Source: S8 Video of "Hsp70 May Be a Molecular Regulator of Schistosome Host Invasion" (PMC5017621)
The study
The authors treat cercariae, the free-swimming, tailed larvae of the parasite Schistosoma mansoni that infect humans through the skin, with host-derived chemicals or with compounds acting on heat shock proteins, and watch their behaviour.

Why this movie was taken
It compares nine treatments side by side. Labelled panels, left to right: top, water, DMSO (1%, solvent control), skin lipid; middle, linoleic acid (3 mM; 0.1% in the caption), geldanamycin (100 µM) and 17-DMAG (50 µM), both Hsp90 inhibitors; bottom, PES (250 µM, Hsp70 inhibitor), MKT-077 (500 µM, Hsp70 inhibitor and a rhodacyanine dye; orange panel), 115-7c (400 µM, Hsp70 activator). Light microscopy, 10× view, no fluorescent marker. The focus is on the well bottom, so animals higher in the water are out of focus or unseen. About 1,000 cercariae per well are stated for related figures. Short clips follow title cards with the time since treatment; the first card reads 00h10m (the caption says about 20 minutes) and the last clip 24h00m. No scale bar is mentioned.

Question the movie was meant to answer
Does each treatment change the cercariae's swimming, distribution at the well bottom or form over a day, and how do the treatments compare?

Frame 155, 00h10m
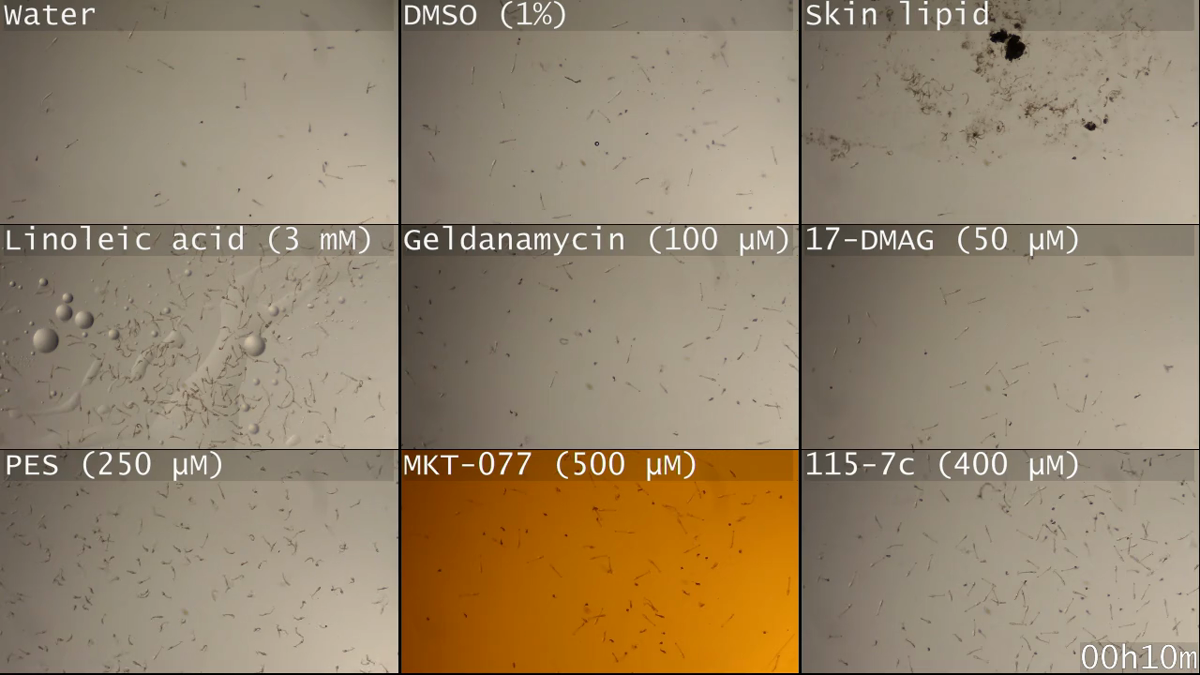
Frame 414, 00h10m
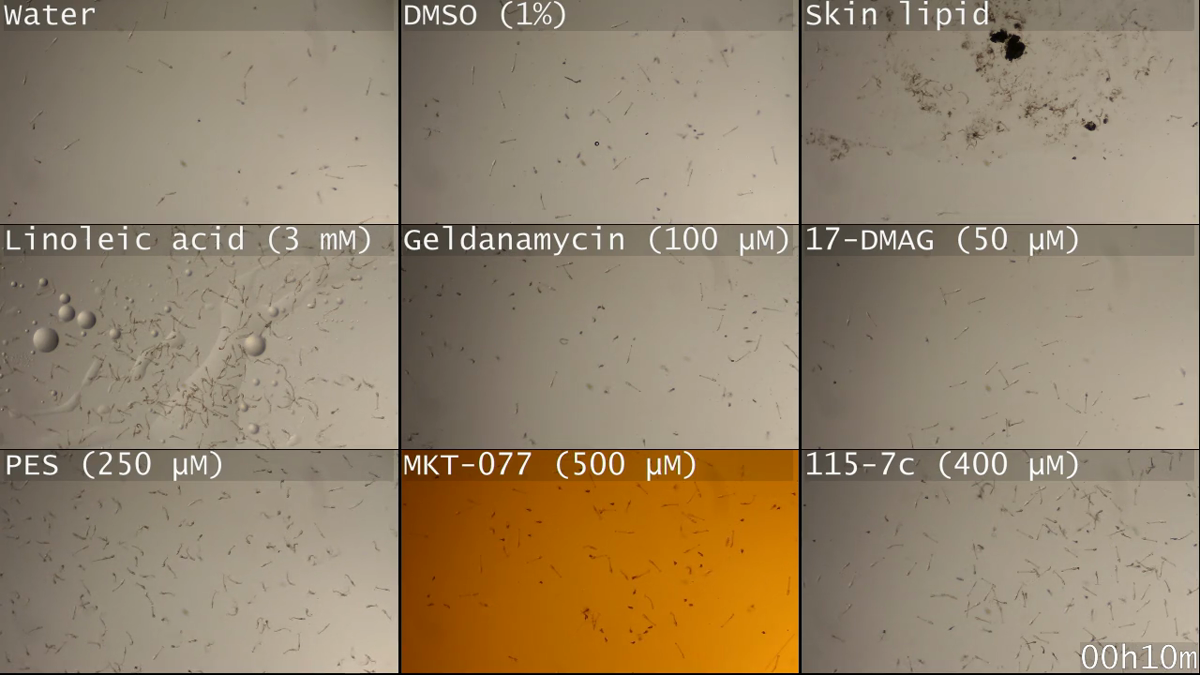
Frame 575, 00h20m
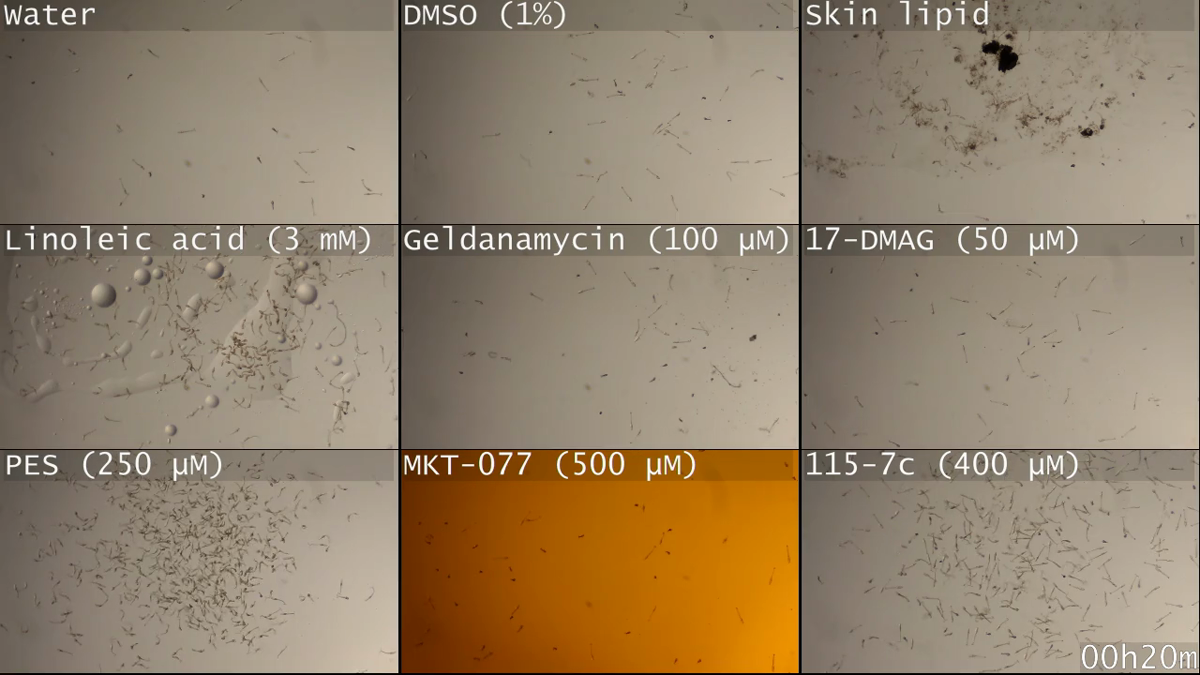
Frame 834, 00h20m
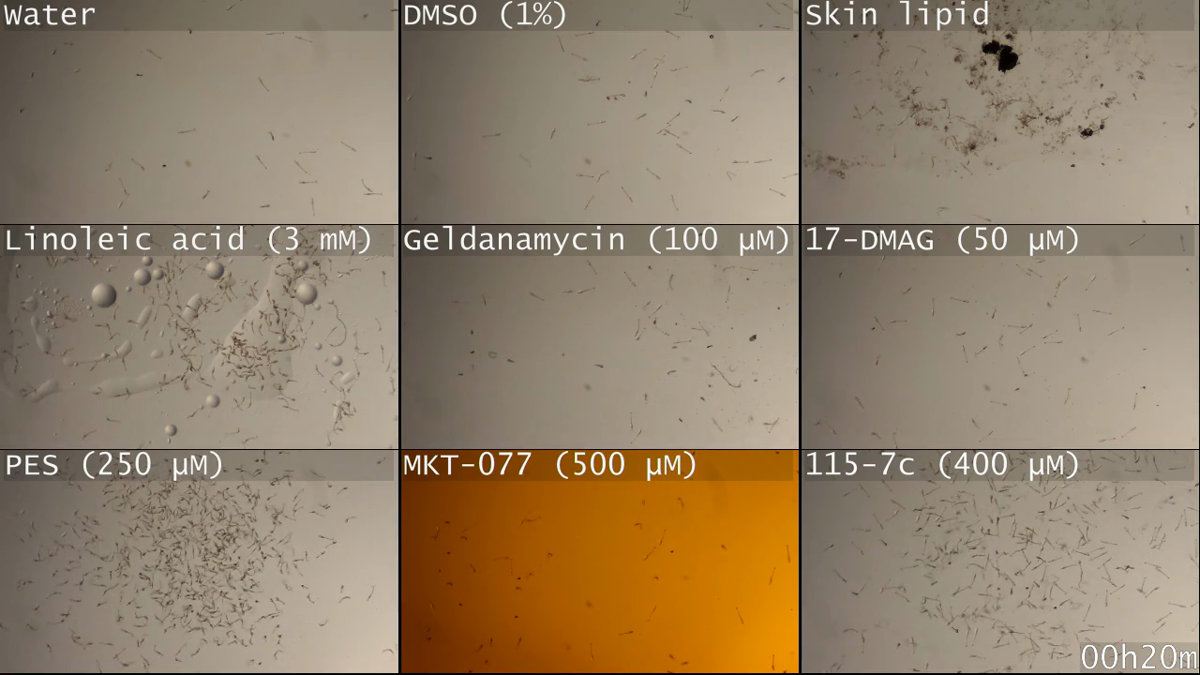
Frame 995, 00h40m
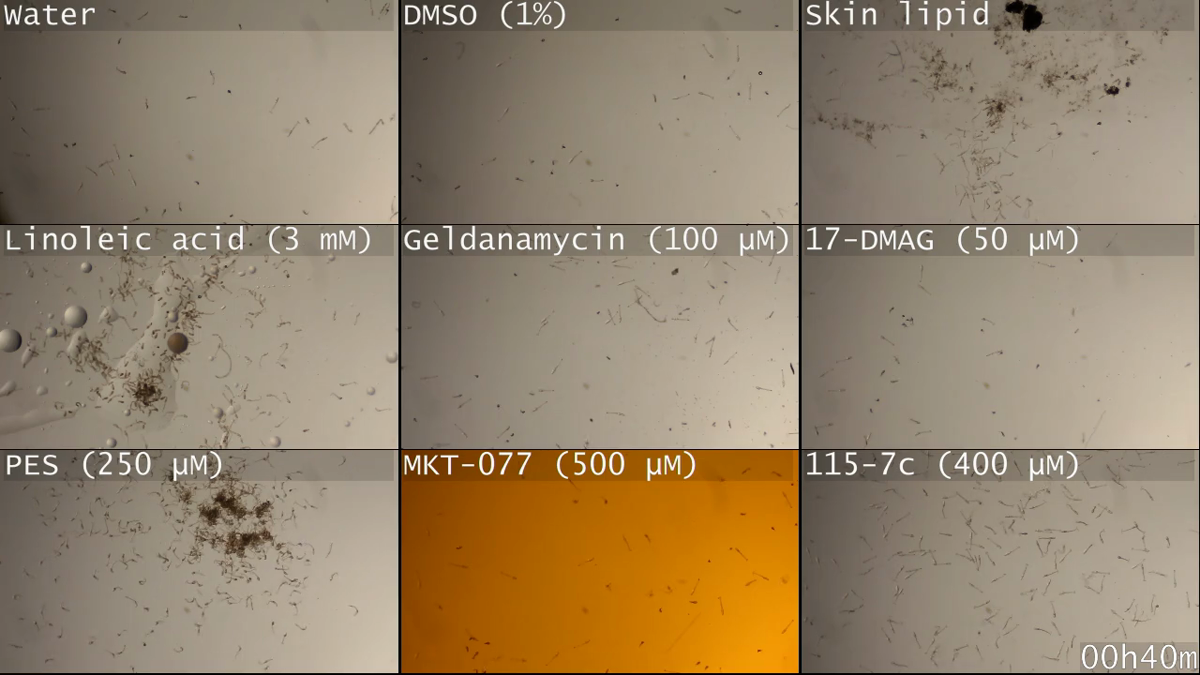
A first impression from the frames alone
PES drives a staged response without lipid: writhing without swimming, clumping, tail loss, then arrest. Seen: larvae writhe in place from 10 min, form a dense patch at 20 min, stand as dark clumps at 40 min, show bare heads and loose tails by 2 h, and are almost motionless by 3-4 h. MKT-077, also labelled an Hsp70 inhibitor, leaves larvae dispersed and swimming over the same period. Known: host fatty acids stop swimming and trigger gland emptying and tail loss. Inference: PES may engage part of the penetration programme, or it may cause over-excitation followed by injury. Its speed (minutes) suggests a direct effect on nerve, muscle, membrane or secretion rather than slow loss of Hsp70 clients.

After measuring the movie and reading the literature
PES makes schistosome larvae writhe, clump, shed tails
Larvae of the blood fluke Schistosoma mansoni treated with the chemical PES sink and writhe within minutes, gather or clump, lose tails over the next hours and are nearly still by four hours; the paper already reports this except the measured rise and fall of movement and the hour at which it stops.

What could not be tested comes first. No movie shows gland release, glycocalyx loss, a death stain or rescue into medium, so whether PES starts the penetration programme or over-excites and injures larvae stays open.

The sequence itself is real. In the PES well larvae are scattered at 10 min, form a dense patch at 20 min and dark clumps by 40 min, and appear as bare heads with loose tails from about 2 h. Among tracked larvae, 84/84 move at 10 min, 26/58 at 2 h, 11/72 at 3 h and 5/82 at 4 h; water gives 21/32 at 10 min and 18/30 at 4 h. Early movement is mostly on the spot: large steps and rotation, about 2 px net shift over 60 frames. Fast swimmers and clumped larvae escape the tracker, and some 40x larvae are blurred by motion at 10 min, so "without swimming" is not proved. My length measure failed to show tail loss; that stage rests on 40x views and is uncounted.

S4 repeats the full course, later at lower doses. S9 and S2 repeat it in part to 2 h, S2 without round clumps and with many tails left. S10 reuses the main footage. Arrest by 4 h thus holds in 2 of 2 wells at 250 uM.

The same movie offers comparisons the first reader left out. 115-7c, an Hsp70 activator, also gathers larvae and keeps them writhing to 4 h, and linoleic acid runs the course faster, with 5/82 moving at 40 min. PES tails are going at 2 h while many larvae still move, which favours triggered shedding over death alone. Against this, still MKT-077 larvae at 24 h include bare heads and loose tails beside tailed ones, so dying can also free tails. I put the triggered response at 55% and injury at 35%.

The Hsp70 link is weak: one inhibitor acts, one does not early on, an activator does, and PES binds thiols covalently with other targets left open. The client-release model is untested.

The paper makes the main claim itself: settling without host signal, clusters, tail loss by 1-3 h, dose effect, death by 24 h, and no early MKT-077 effect (Figs 2, 3, 4). Left over are the motion curve, arrest by about 4 h, and onset in the S4 2 min clip. Searches found no independent report. Confirmed, but the source paper's own headline.

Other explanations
1. Over-excitation then injury, with secondary tail shedding: about 35%. For: motion above DMSO in the S4 2 min clip (0.52 against 0.27), decline to arrest, reported death by 24 h, bare heads and loose tails in the dead MKT-077 well. Against: PES heads intact at 2 h; tail loss starts by 2 h while 26/58 larvae still move, so it does not simply follow death. No death stain decides it.
2. Target is other thiol proteins rather than Hsp70: about 50%, compatible with either account above. For: PES binds cysteines covalently and other targets are left open; MKT-077 does nothing early; the Hsp70 activator 115-7c also gathers larvae and keeps them writhing. Against: the paper's model in which PES and 115-7c both release a client, untested.
3. Solvent, focus, drift or splice artefact: under 3%. DMSO wells stay normal, drift about 0.
4. Clumping by swirl or optics: under 5%. 40x views show attached larvae.

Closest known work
Nearest: PMC5017621 (opened, the source): same response and same MKT-077 contrast. Left as new: the motion curve, arrest by 4 h in 2 of 2 wells, and the early onset in S4.
PMC7948744 (opened): PES covalently modifies cysteines of human Hsp70, other targets left open; different system, bears on mechanism.
PMC9674609 (opened, passages): CaMKII and neuromuscular activity in S. mansoni; no PES.
PMC11172192 (opened; search terms found nothing useful): PES in HeLa cells.
Not opened: PMC4117452 (Hsf1 in acetabular glands), PMC5071895 (PKC and ERK in early schistosomules), PMC5351870 (glycocalyx shedding in Trichobilharzia).
Searches found no independent report of PES on cercariae.

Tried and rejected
Skeleton length as a tail-loss measure: does not separate tailed controls from bare heads. S10 as a repeat: shared footage. Larger 24 h frame change in PES as revival: local alignment recovers part of it. Arrest without tail loss in MKT-077 as a clean argument against injury: weakened, bare heads and loose tails are present there too. Raw frame difference as motion score: grows with larval number, replaced by mask turnover and tracking. First load of the other movies ran out of memory.

